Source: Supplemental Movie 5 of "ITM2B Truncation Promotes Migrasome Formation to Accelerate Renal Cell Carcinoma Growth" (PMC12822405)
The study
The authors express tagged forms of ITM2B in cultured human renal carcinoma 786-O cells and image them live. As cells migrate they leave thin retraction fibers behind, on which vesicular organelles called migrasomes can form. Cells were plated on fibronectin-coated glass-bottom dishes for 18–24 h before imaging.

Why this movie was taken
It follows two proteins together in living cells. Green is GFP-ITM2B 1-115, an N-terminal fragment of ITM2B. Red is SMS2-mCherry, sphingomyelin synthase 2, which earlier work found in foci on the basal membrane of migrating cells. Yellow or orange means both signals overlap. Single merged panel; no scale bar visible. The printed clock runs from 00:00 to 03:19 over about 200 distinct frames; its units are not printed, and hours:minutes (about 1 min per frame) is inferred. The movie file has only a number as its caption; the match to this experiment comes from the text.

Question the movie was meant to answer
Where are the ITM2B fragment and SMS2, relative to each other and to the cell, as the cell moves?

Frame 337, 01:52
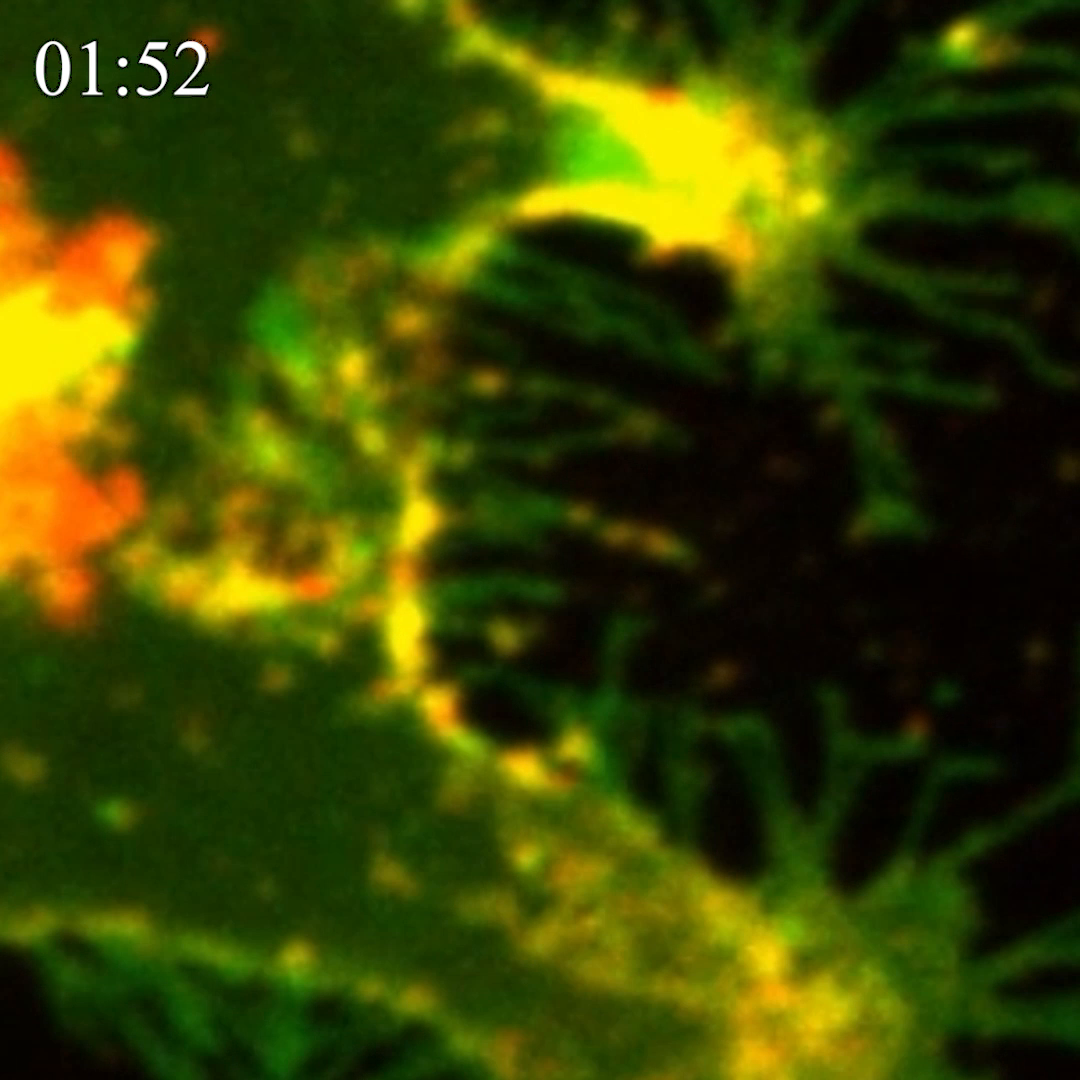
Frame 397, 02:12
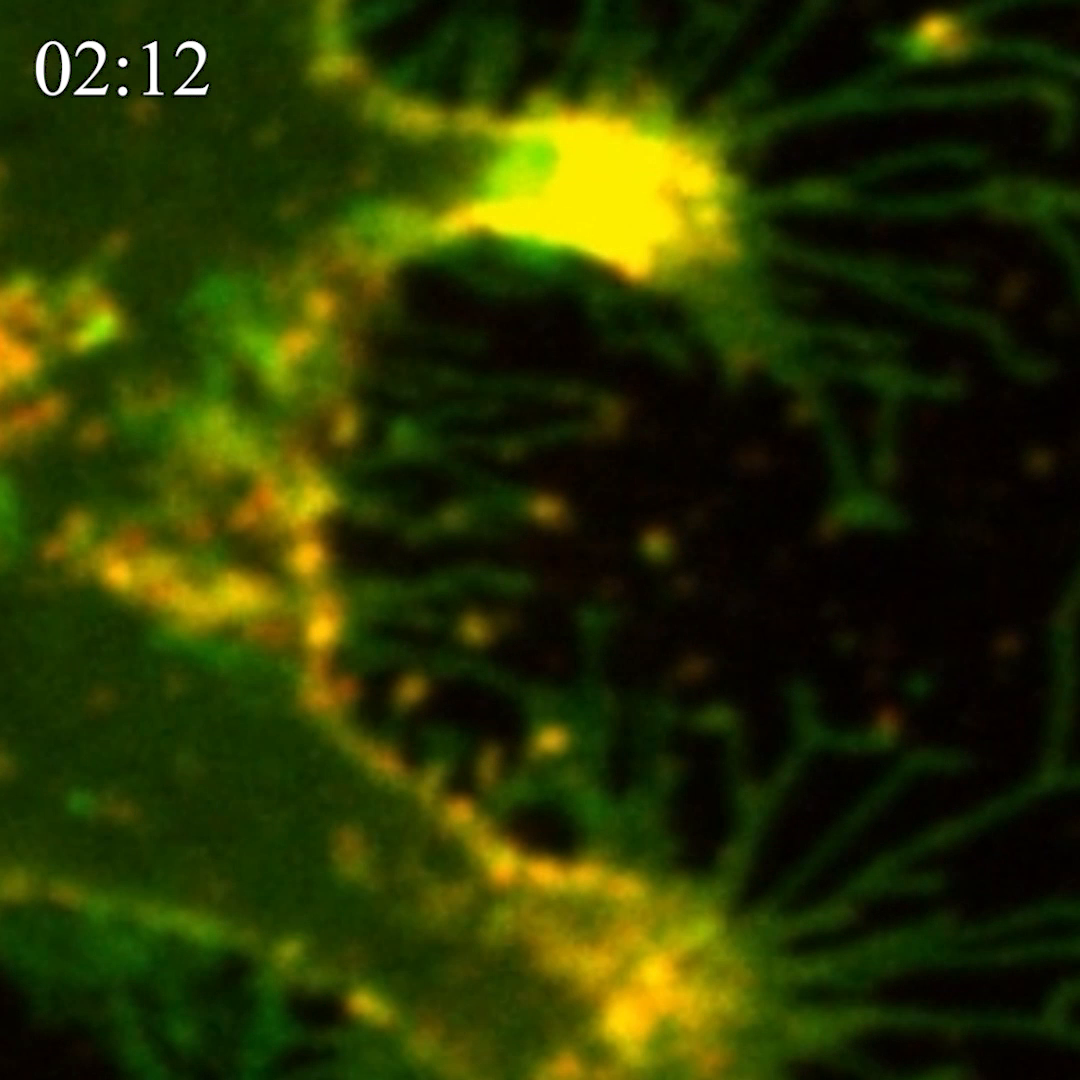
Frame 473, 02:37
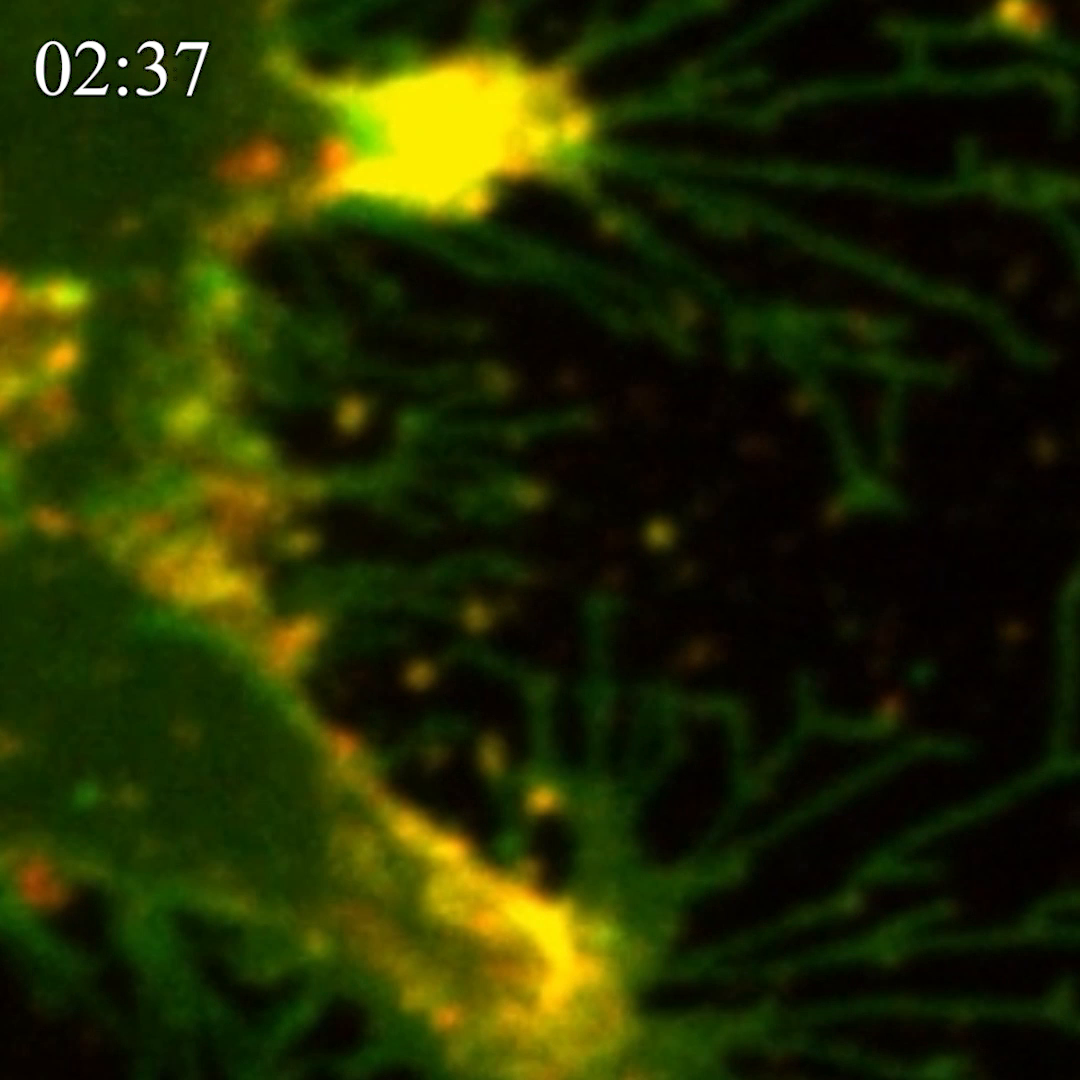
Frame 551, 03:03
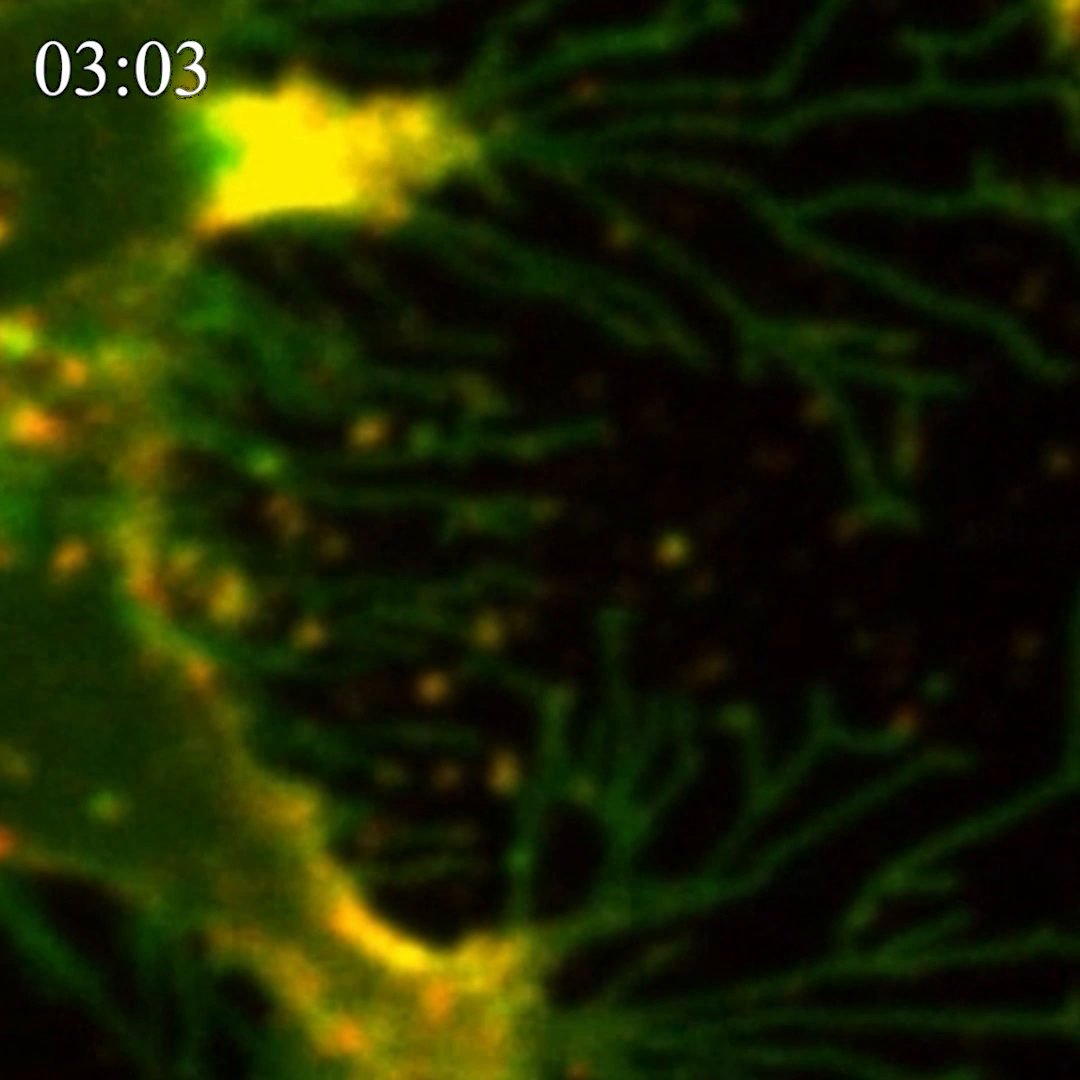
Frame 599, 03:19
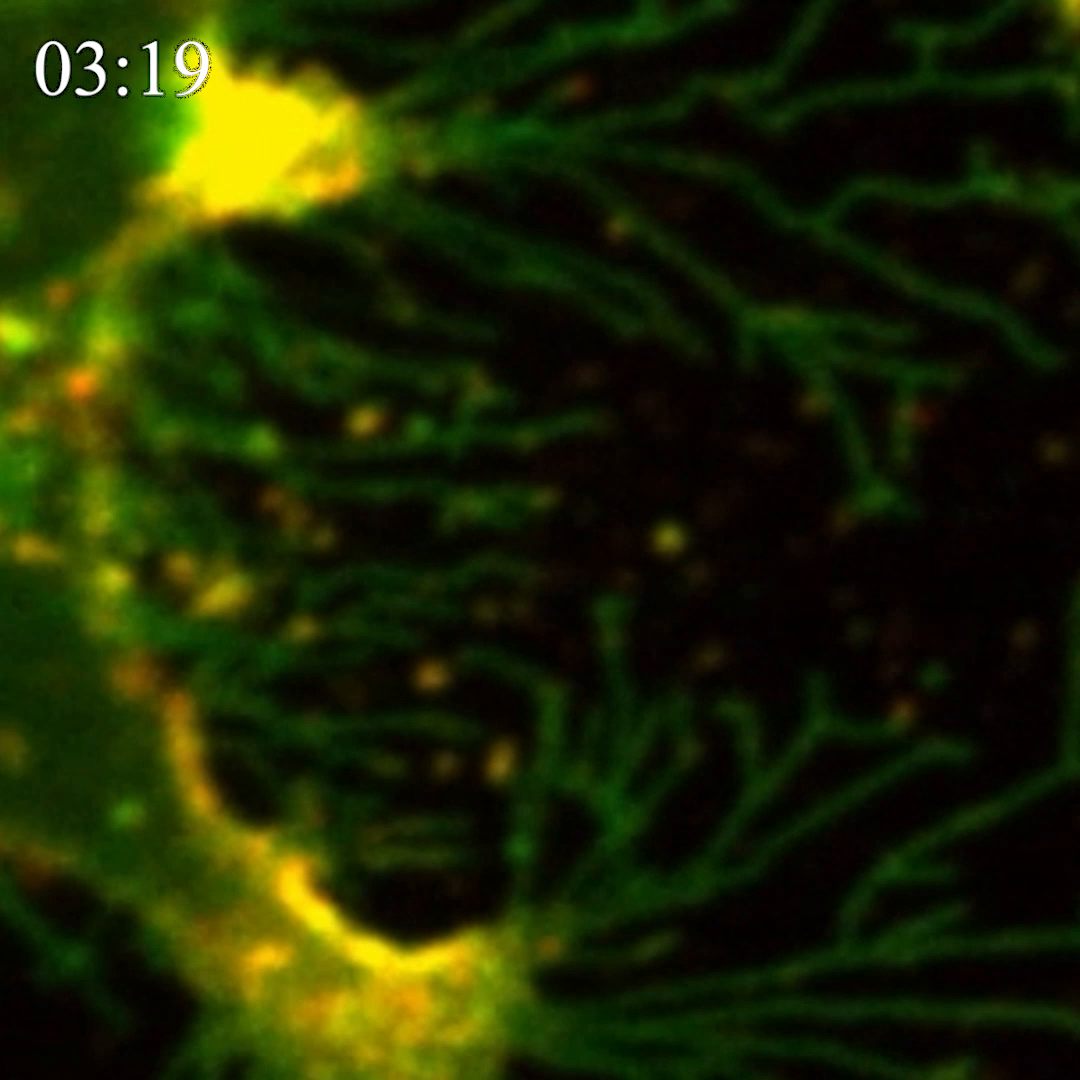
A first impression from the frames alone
Foci form and hold their place under the cell before the edge passes over them. Part of the punctate network stays nearly fixed relative to outside fibers while the main compartment cluster moves inward and the rim closes in; the rim then leaves several of these puncta outside by 03:19. Earlier work described stationary SMS2 foci near the leading edge that later become migrasome sites. Here a similar conversion seems to happen behind a retracting edge, and the ITM2B fragment is already in the foci before exposure. The inference is that the fragment enters the sites early rather than being added after shedding.

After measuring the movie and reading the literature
Spots stay put while the cell withdraws
As this kidney cancer cell pulls back, about a third of the two-colour spots left outside it were already sitting still at that place under the cell, which the authors already describe and illustrate with this movie.

Tests this claim needs and cannot get here come first. TIRF or z-stacks would show whether the puncta are basal; integrin and TSPAN4 labels would show whether they are adhesive migrasome sites; unsaturated channels would show which protein arrives first. None can be run on this file. The test of descent could be run, and most spots failed it.

The reader proposed that spots with both SMS2 and the ITM2B fragment hold their place under the cell until the retracting edge passes, so that the fragment is in the sites early. After removing large image jitter using the outside fibres, 5 of 14 exposed two-colour spots had a signal at their final place in over half of the frames before the rim arrived; random places average 0.08, with a 99th percentile of 0.50. Only one is really clear. The spot at (363,420) keeps its position to 1-2 px from minute 100 to 198, while the rim moves from about 110 px away to meet it near minute 120, and both colours are there beforehand. Nine of 14 do not pass; (500,766) appears only with the rim. Looking forward, only 0-3 of 1-5 stable interior puncta per window remained as exposed spots, and stricter tests gave fewer. So the network as a whole does not hold its place.

In Movie 2, another cell with GFP-ITM2B alone, 12 of 46 well-tracked exposed spots had fixed precursors, against 1% of random places. Movie 4 is compatible by eye and Movie 6 cannot test it.

What is seen is a minority of puncta fixed relative to the fibres and then exposed, in one two-colour cell. Anchoring and basal position are inferred, helped by the paper's TIRF panel; conversion to migrasomes is not seen here.

The source paper already says it: immobile ITM2B vesicles on the basal membrane enter fibers when the cell moves away, they lie at SMS2 foci, and both proteins 'remained and entered RFs', citing this movie. Figure 3G marks such spots with arrows. A review describes anchored SMS2 foci formed at the leading edge and later found on retraction fibers, so exposure behind a retracting edge is part of the known account. The only remainder is a rough yield, which blur and crowding make uncertain. Interest is low.

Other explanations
1) Spots formed at, or deposited by, the rim: likely for part of the 9 of 14 without a qualifying precursor (about 60%). Seen for (500,766), 0.00 occupancy before the rim. Against as the only route: (363,420) is about 110 px inside at min 100.
2) Endosomes trapped by chance in the thinning rear: about 15% for the clear case, about 35% for the weaker ones. For: the network moves and merges. Against: 1-2 px stability from min 100 to 198. TIRF or z-stack would decide; neither is in the file.
3) Chance overlap of a crowded network with final positions: about 5% for (363,420), up to 30% for the weaker ones. The null 99th percentile is 0.50, but null places were not matched for local crowding.
4) Bleed-through or display scaling: under 10%. Fibres measure red/green 19/44 and spots about 1:1 or redder, so the channels separate; absolute amounts cannot be read.

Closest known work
Nearest: PMC12822405 (source; passages and figures opened). Same movie, same proteins, same conclusion. Left over: only a rough count of how many exposed spots had fixed precursors.
PMC11473597 (JCB 2024 review; passages opened): SMS2 foci form on the basal membrane at the leading edge, remain anchored as the cell migrates, and pass into retraction fibers to set migrasome sites, citing Liang et al. 2023 (original not opened). Same behaviour for SMS2; no ITM2B in the passages read.
PMC10397319 (passages opened): PIP5K1A and Rab35 reach migrasome sites before growth; different proteins.
PMC11291916 (abstract only): secretory carriers actively moved into migrasomes at the rear; transport rather than fixed foci.

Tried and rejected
Backward tracking in unaligned frames: jumped between neighbours. First alignment hit its search limit; one run returned nothing; redone in a check. Cell mask, ring and first rim definition dated exposure too late or left bright spots scored as still inside; replaced in a check. The bright-cluster edge in a check was confounded by the rim and is not used. Movie 2 tests in checks missed spots plainly visible in a check, so their near-zero counts do not count; a check corrected the jitter by peak voting and recovered them. No distances in micrometres: the movie has no scale bar.

